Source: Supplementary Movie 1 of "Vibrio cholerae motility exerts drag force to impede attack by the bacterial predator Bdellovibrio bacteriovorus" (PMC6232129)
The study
The authors look for genes and traits of the bacterium Vibrio cholerae (the prey) that change how easily it is attacked by Bdellovibrio bacteriovorus, a small predatory bacterium that attaches to other Gram-negative bacteria, enters their periplasm, turns them into round bodies and multiplies inside. They use mutant screens, competition tests, flow cytometry and microscopy.

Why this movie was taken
To watch live predator and prey together in liquid. It is one wide field of V. cholerae infected with B. bacteriovorus, seen by phase contrast with a x90 objective and played at full speed. There is no fluorescent marker or colour code; cells are seen by their contrast against the grey background. The frames show no clock, scale bar or labels. The prey strain (probably motile wild type), the predator-to-prey ratio and the time since mixing are not stated for this movie. Supplementary Movie 2 is an enlarged, slowed part of it.

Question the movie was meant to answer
How do the prey and predator cells move in the mixture, and what happens when they meet?

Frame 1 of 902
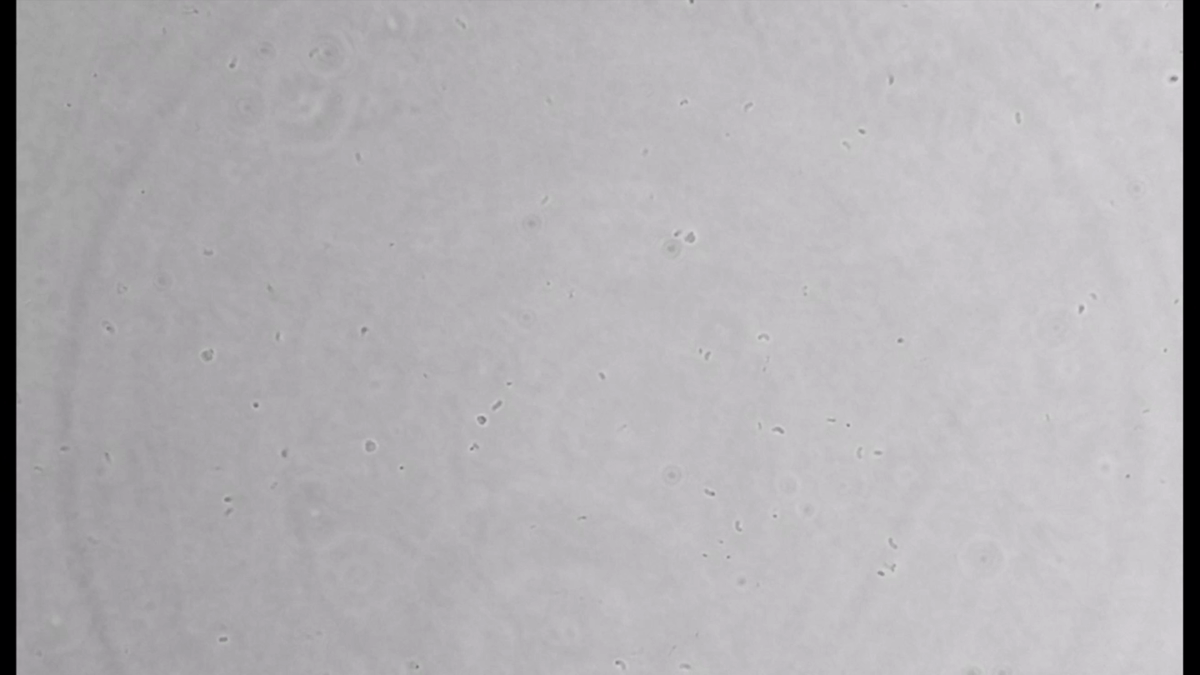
Two swimming bacteria share this liquid, and predation begins only when they collide. Vibrio cholerae, the prey, is a curved rod driven by a single sheathed polar flagellum. Bdellovibrio bacteriovorus is a much smaller vibrioid cell, also with a sheathed polar flagellum, and is known from other work to be among the fastest bacterial swimmers for its size. After contact it attaches, at first reversibly, then opens and reseals the prey envelope, settles in the periplasm and remodels the prey wall so the rod rounds into a bdelloplast. Growth and release then take hours, so a short live recording should mainly test motility, encounter and attachment.

At the start the population is sparse and mixed. Many cells keep the comma or short-rod shape of intact V. cholerae, some lying in pairs or small groups, which could be dividing cells, chance neighbours or prey with attached predators. A few larger, rounded bodies are probably bdelloplasts, suggesting that some prey were already invaded, although stressed, spherical vibrios could look similar. The smallest dark specks may be free predators, but vibrios seen end-on would also look like dots. Blurred, ringed cells lie above or below focus, so the mixture has depth. One still cannot show which cells are swimming.

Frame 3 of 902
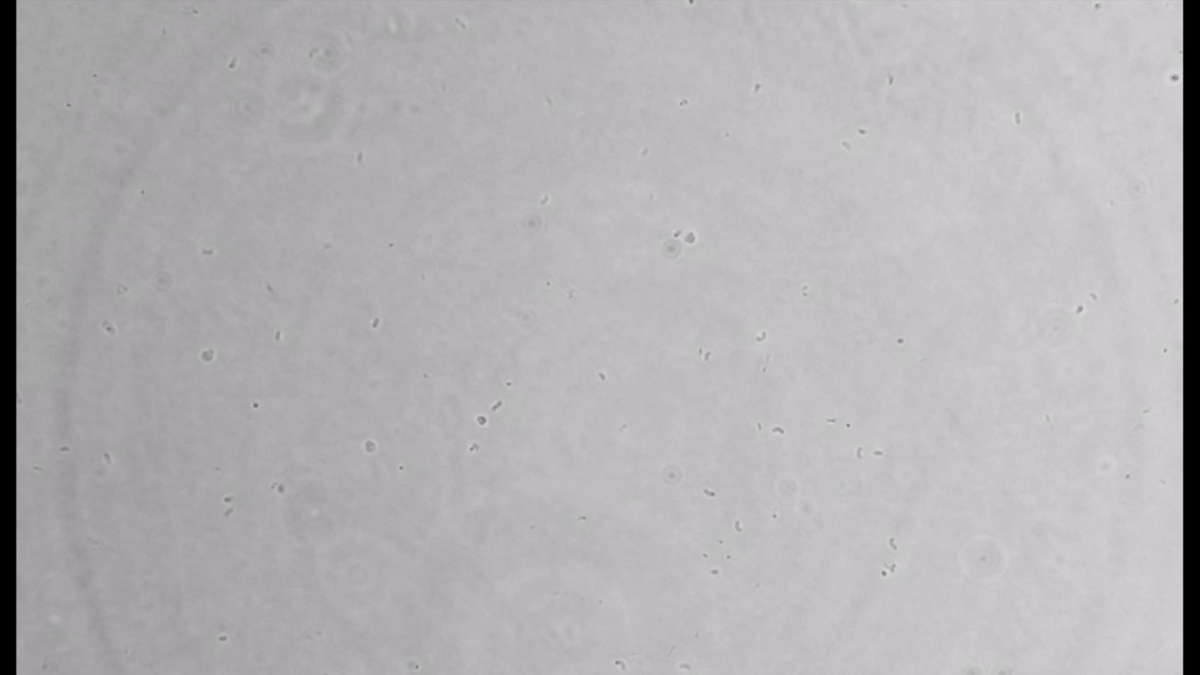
A minority of the vibrios are swimming, while most of the population stays put. A short, prey-sized rod near the rounded bodies in the left half advances by about one body length and turns. Another, lower and also among these bodies, moves about three lengths downward, and a third in the upper middle travels nearly two. Neighbouring cells barely shift, so bulk flow or Brownian jitter is a poor explanation; rotation of the polar flagellum, powered in V. cholerae by sodium ions flowing through its motor, probably drives these runs.

The stationary rods could be stuck to the glass, resting or already impaired by predators; stillness alone does not distinguish these. The rounded bodies also hold position, which fits bdelloplasts, known from other work to lose motility, but does not prove invasion. One keeps a small knob at its edge, possibly an attached bacterium or part of the body itself. No collision or new attachment is visible, and no small speck can be identified as a fast predator.

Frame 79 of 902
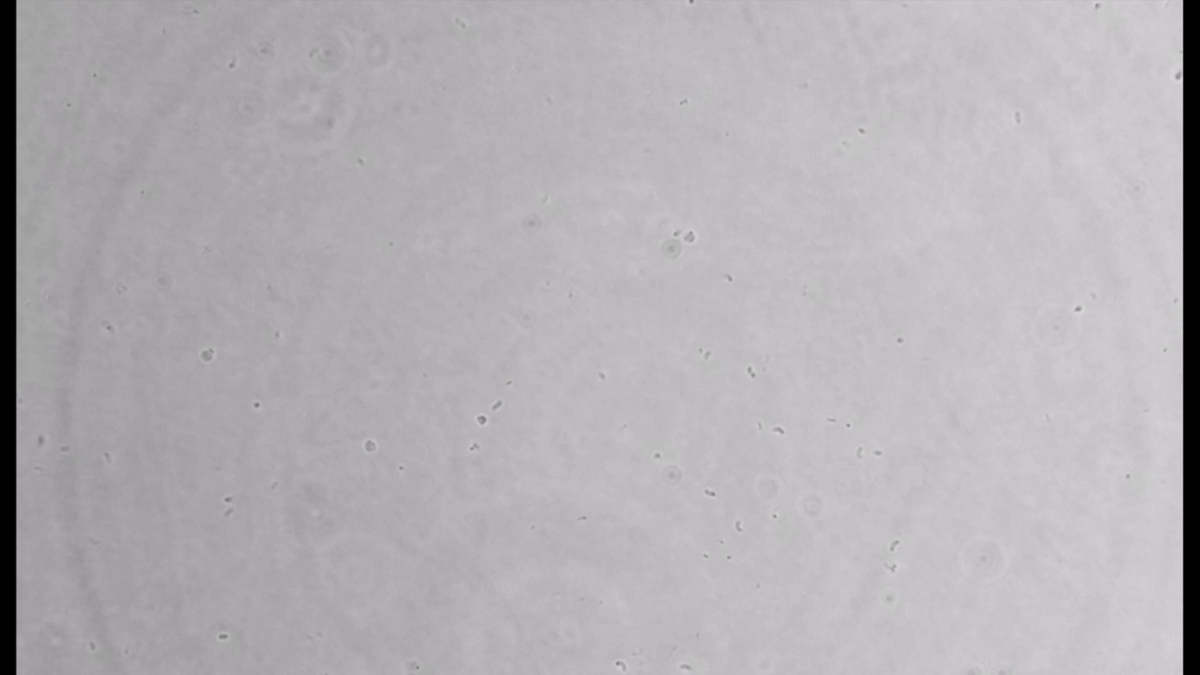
One vibrio-sized swimmer, made of two joined parts, is circling close to the glass and has already gone once around a resting pair of cells. After lingering right of centre, it lifts out of focus, returns, and then runs a full clockwise loop six or seven body lengths wide around the small pair below the central rounded body, coming within about a body length without stopping. The authors' enlarged copy of this stretch marks this cell as a predator–prey interaction, so it may be prey carrying an attached *Bdellovibrio*; its waist would equally fit a dividing vibrio, and its total length is that of an ordinary one.

The upper-middle swimmer of the previous interval probably sweeps right, down and back left, then stops below the central rounded body. Other prey-sized rods leave the upper edge and the left half, and new ones arrive. Static neighbours rule out bulk drift, so flagellar swimming in and out of this thin layer explains the turnover.

Settled rods dim and sharpen together across the field, which is compression rather than a change in the cells. The large rounded bodies neither move nor change shape, and two keep the same adjacent small cell or rod; adhesion to each other or to the glass would explain that.

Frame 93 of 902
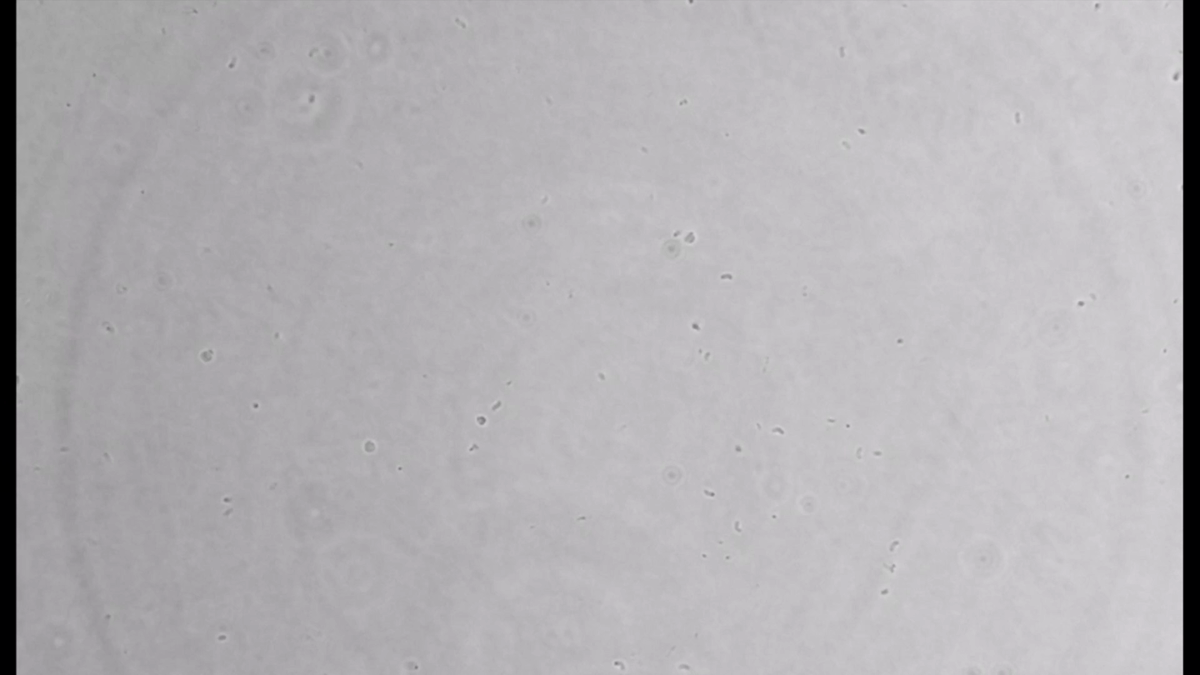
Motile cells make runs, slow, touch a neighbour and leave again, so contact alone is not capture. The two-part swimmer repeats its clockwise path around the small resting pair: it runs several body lengths sideways, slows just below the pair, briefly overlaps one of its cells and then runs on past it. The pair stays behind and no lasting attachment forms. If this swimmer is prey already carrying a predator, as the authors' marking suggests, its flagellum is clearly still working; if it is a dividing vibrio, this is simply prey touching prey. The slowing could be the collision itself or a flagellar reversal followed by a flick of the hook, known from other work to reorient vibrios. A second swimmer follows a curved path below the pair, as expected for a polar-flagellated cell swimming near glass.

A nearby resting rod mainly changes its angle, suggesting a tethered or loosely stuck cell. In the upper left, a vibrio overlaps a blurred halo, but different focus makes contact doubtful. The probable bdelloplasts remain unchanged, and no free predator can be identified with confidence.

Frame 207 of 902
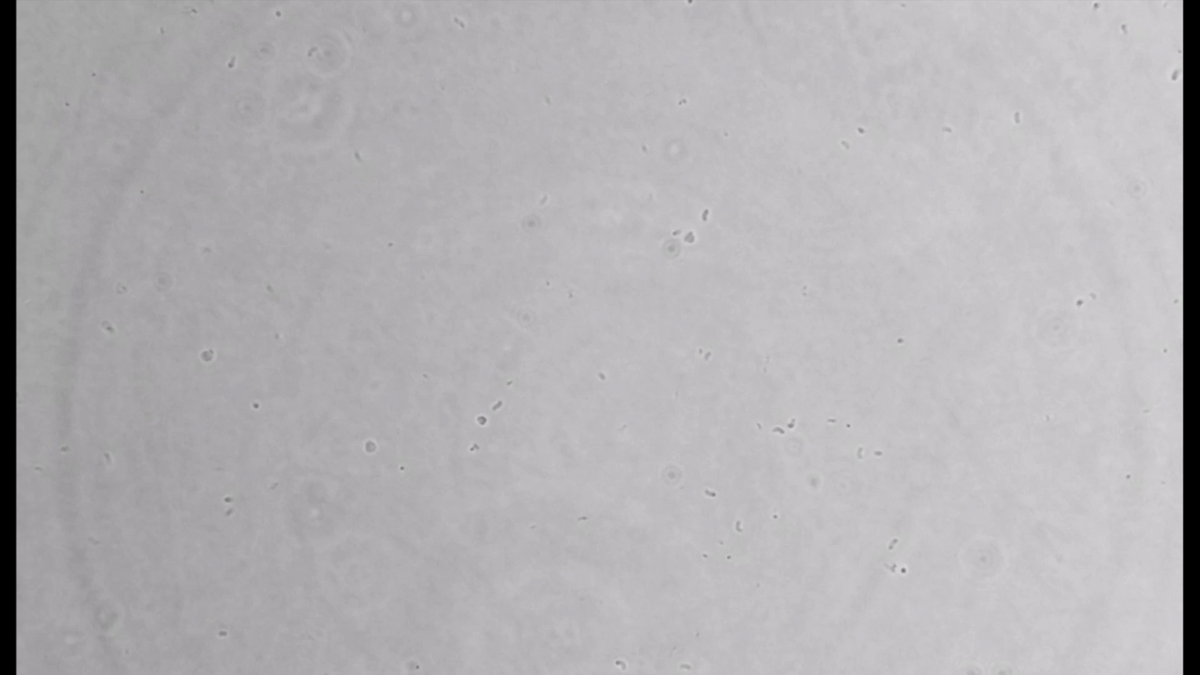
The circling two-part cell meets two neighbours in turn, leaving the first and settling beside the second. Early on it loops around and repeatedly bumps the vibrio that had stopped below the central rounded body; the two overlap, then part within about a second at ordinary playback. One of them, by its shape probably the same two-part cell, swings down past a curved resting rod right of centre, makes another turn, returns late in the interval and stops abruptly within a body length of that rod. It then stays. Adhesion to the glass, to the rod, or the onset of a predatory attachment could all arrest it; *V. cholerae* that land on glass come from orbiting cells in other work (PMC4624765), so prey behaviour alone is enough.

The bumped vibrio soon runs up to the central rounded body and then hovers within one or two body lengths, turning slowly. Its size suggests *V. cholerae*, and the body does not respond. Its loss of sustained swimming could be a motor pause, sticking to the glass, or damage from a predator too small to see.

At lower right, a compact dark cell wanders slowly around a small cluster and lies beside it at the end; drift explains this better than attack. The vibrio over the upper-left halo leaves while the halo remains, so it was crossing at another depth. No new rounding is visible.

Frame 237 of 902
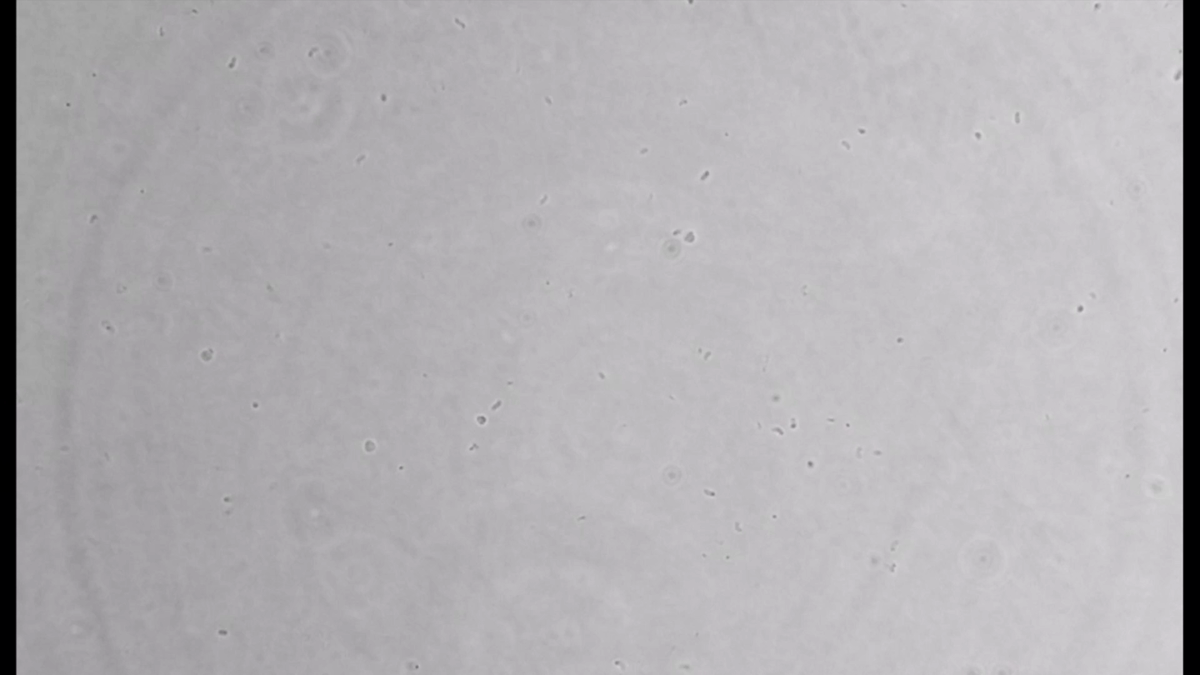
One encounter is dissolving while another holds. The vibrio hovering beside the central rounded body makes a short run of about three body lengths midway, then settles again; the body keeps its shape and its smaller neighbour. A resumed flagellar run or release from the glass would explain this stop-and-go behaviour. The two-part cell that stopped beside the curved rod right of centre does not leave: it stands with one end dark and the other paler, as if partly tilted, and keeps within a body length. A dark cell that rises into focus drifts slowly past this couple without sticking.

At lower right, the compact dark cell slides along its cluster and blurs slowly out of focus instead of darting away. A drifting, non-swimming vibrio fits that better than a predator making and breaking a first contact.

Near the left edge, a vibrio-sized swimmer covers several body lengths late in the interval, while surrounding cells hold still. A rod in the upper left swings to a new angle early, then keeps it, consistent with pivoting around a stuck pole. No new invasion or rounding is visible, and no free *Bdellovibrio* can be identified with confidence.

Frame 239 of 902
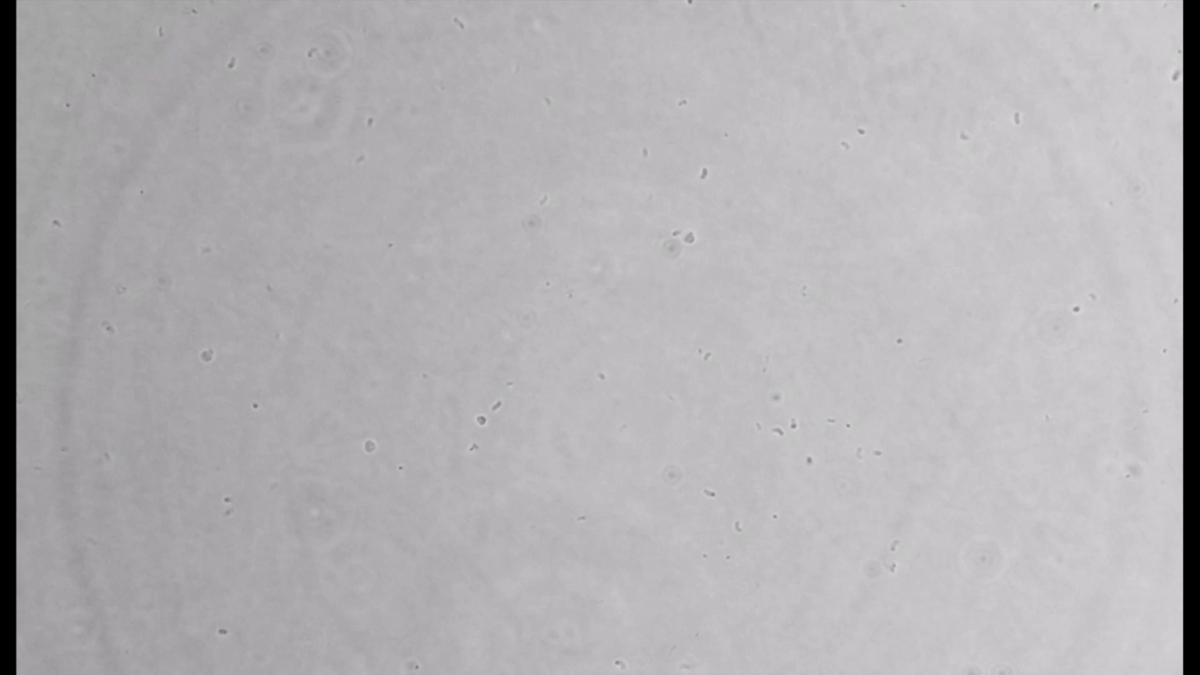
Prey-sized cells are in fast runs, and this short gap catches several with little ambiguity. The vibrio near the left edge, probably the late swimmer of the previous interval, covers about three body lengths and changes its tilt; a second in the upper left travels more than two toward a resting rod but stops short of contact. A third, at upper right, moves about one. If playback is real time at 25–30 frames per second and a cell is about 2 µm long, the fastest does very roughly 80–100 µm per second. That suits a sodium-driven polar flagellum and is hard to explain by Brownian motion. *Bdellovibrio* can be as fast, so size, not speed, favours *V. cholerae* here.

A rod left of the upper centre swings from nearly horizontal to upright with little displacement, consistent with pivoting on a stuck pole. The probable bdelloplasts stay fixed and rounded, and no collision or attachment occurs.

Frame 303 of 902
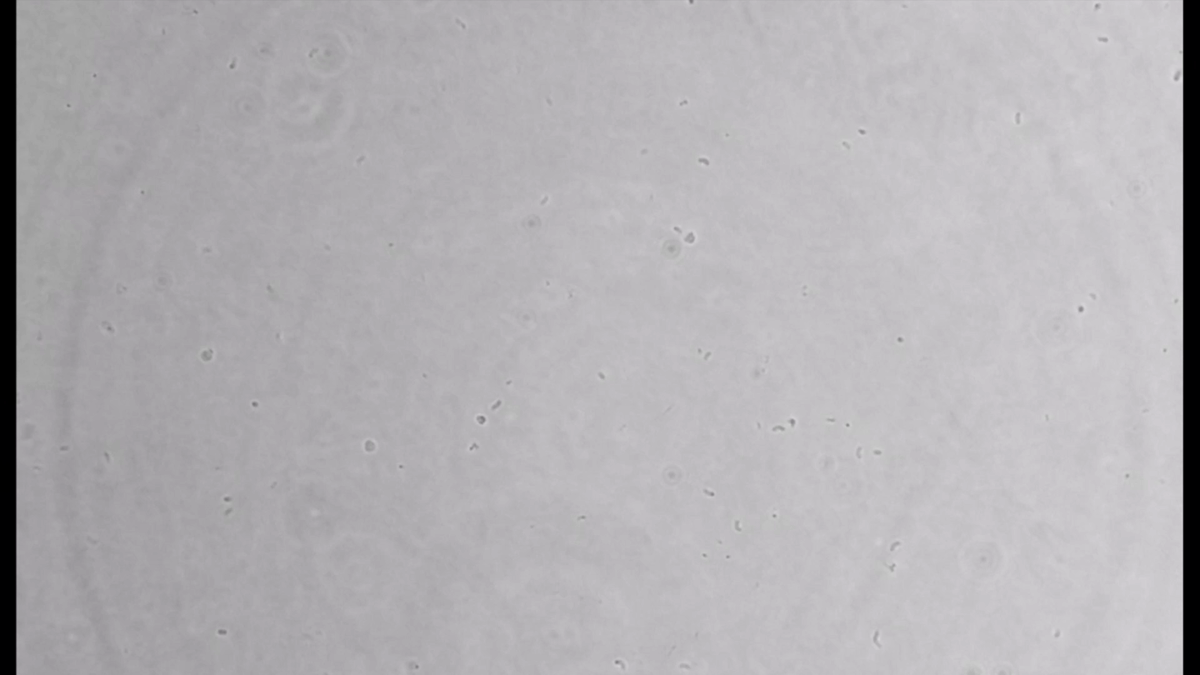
The two-part cell beside the curved rod right of centre stays but begins to pivot, so it is held loosely at one point rather than welded along its side. Early in this interval it tips over and briefly lies bent toward the rod; for the rest it hangs with its dark end outward, and no gap of more than about a body length opens. A vibrio turning about a stuck pole would do this, and so would prey dragged by an attached predator; neither can be told from its shape. The curved rod does not respond.

Elsewhere the swimmers turn over. The two fast vibrios at the left edge and upper left have gone. A prey-sized cell, probably the upper-left one, appears a few body lengths away beside the halo early on, then is lost from view. The resting rod it had approached remains, so no capture followed. New cells near the upper right and lower edge probably swam in or rose into focus. The lower one is long and bent: a dividing vibrio, two touching cells or prey with an attached predator would all fit.

The vibrio above the central rounded body drifts about one body length farther away in small steps, turning from upright to sideways. Such slow movement suggests loose tethering or Brownian motion more than a flagellar run. The probable bdelloplasts keep their shape and neighbours, and no new rounding is visible.

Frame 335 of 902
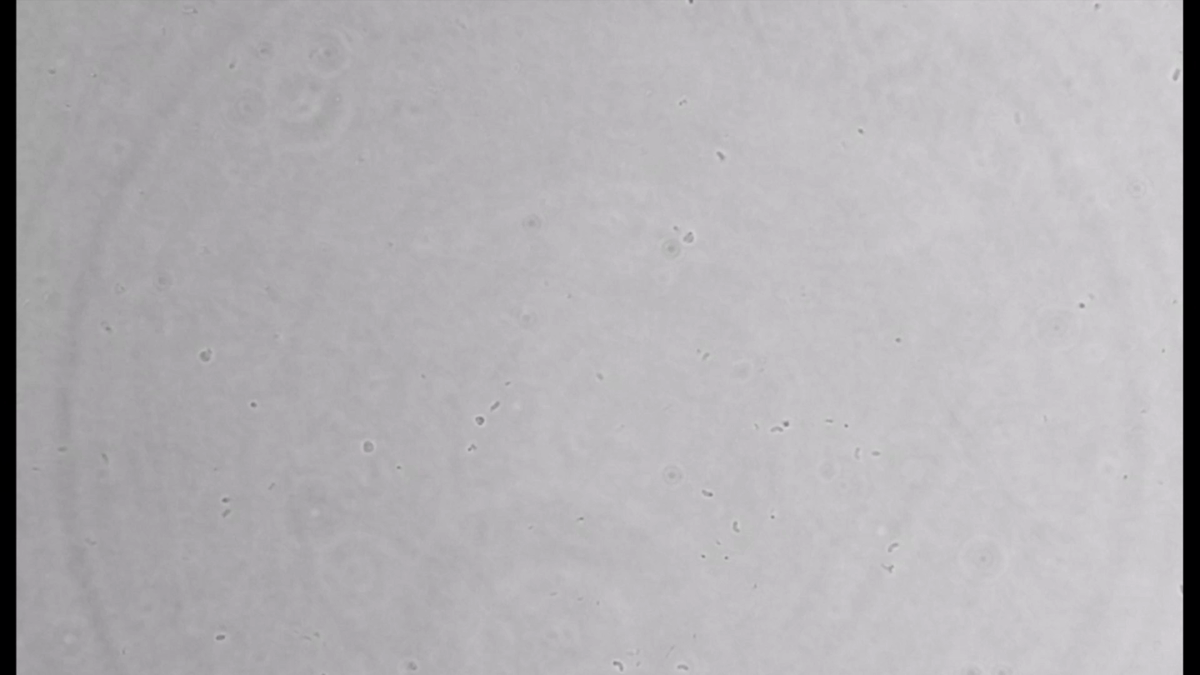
The cell that joined the curved rod right of centre now stands up and shrinks to a dark, round outline, which looks like rounding but is better explained by tilting. Within this short interval it swings across, moves about half a body length toward its partner and becomes a compact spot roughly half a vibrio length across. The vibrio drifting above the central body shows a spot of the same size and darkness when it briefly turns end-on, whereas the rounded bodies are clearly larger. The change is also complete in about a second, and predators in other work need minutes after attachment before they invade (PMC11003981). So this is most likely a vibrio, with or without an attached predator, held by one pole.

The rod above the central rounded body keeps drifting away in small steps, adding about one and a half body lengths and tilting diagonally. This slow progress fits Brownian drift or weak, intermittent propulsion near the glass. Because it keeps gaining distance, a firm tether now looks less likely than I suggested. The long, bent cell near the lower edge has left, so whatever it was, it was not fixed there. A few brief arrivals at the margins fit fast swimmers crossing the thin layer.

The probable bdelloplasts stay put, the central one with its small neighbour.

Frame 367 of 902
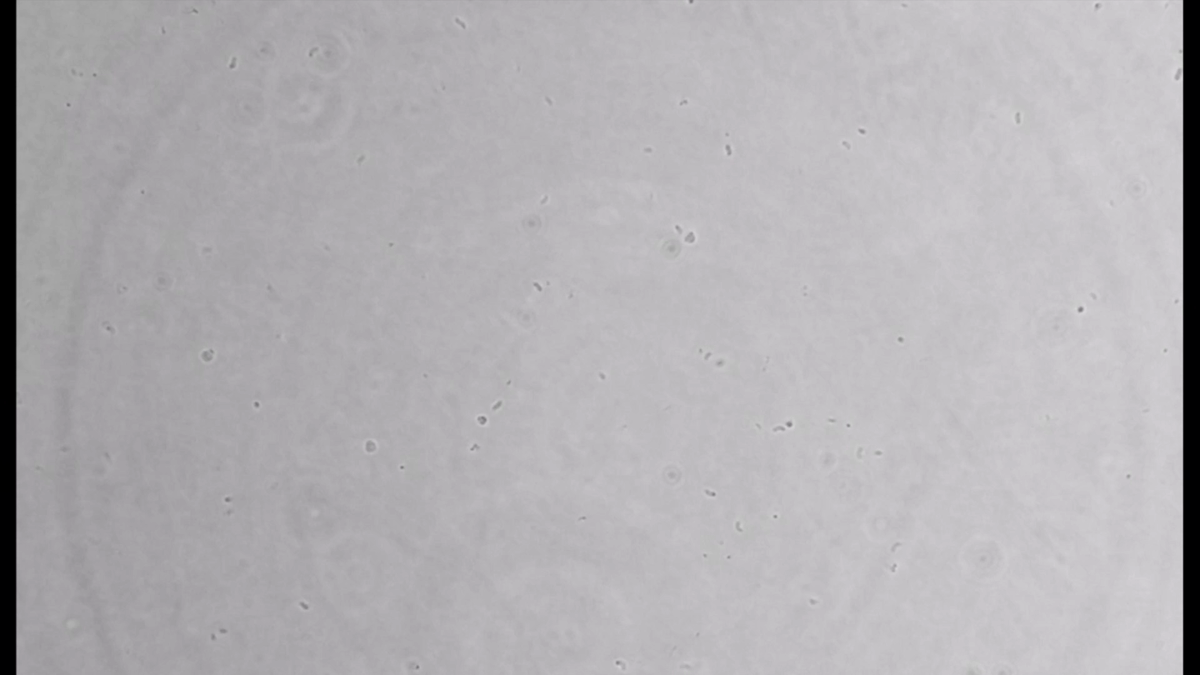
A slowly drifting cell is carried up to a resting pair, which shows that encounters here do not need swimming. The compact cell now about a body length from the small pair below the central body came from beside the curved rod farther right: it has crossed the gap over the last few intervals in small, irregular steps, moving in and out of focus, with no run. Brownian drift or weak propulsion explains this; a *Bdellovibrio* hunting at speed does not. It could be a vibrio seen end-on or a small rounded cell, and no attachment is evident.

Several prey-sized cells also occupy previously empty liquid, including one left of the central rounded body and others toward the lower left and lower right. They probably swam in or rose into focus, while the settled cells hold position. The cell that joined the curved rod remains compact and in place.

The slowly wandering rod above the central body turns upright and adds less than one body length. A tiny speck beyond its far end has not moved, which fits debris or a stuck cell more than a pursuer. At lower left, a two-lobed cell now looks like two offset parts, which could be hinging daughters or touching neighbours. The probable bdelloplasts remain fixed and rounded, without new rounding elsewhere.

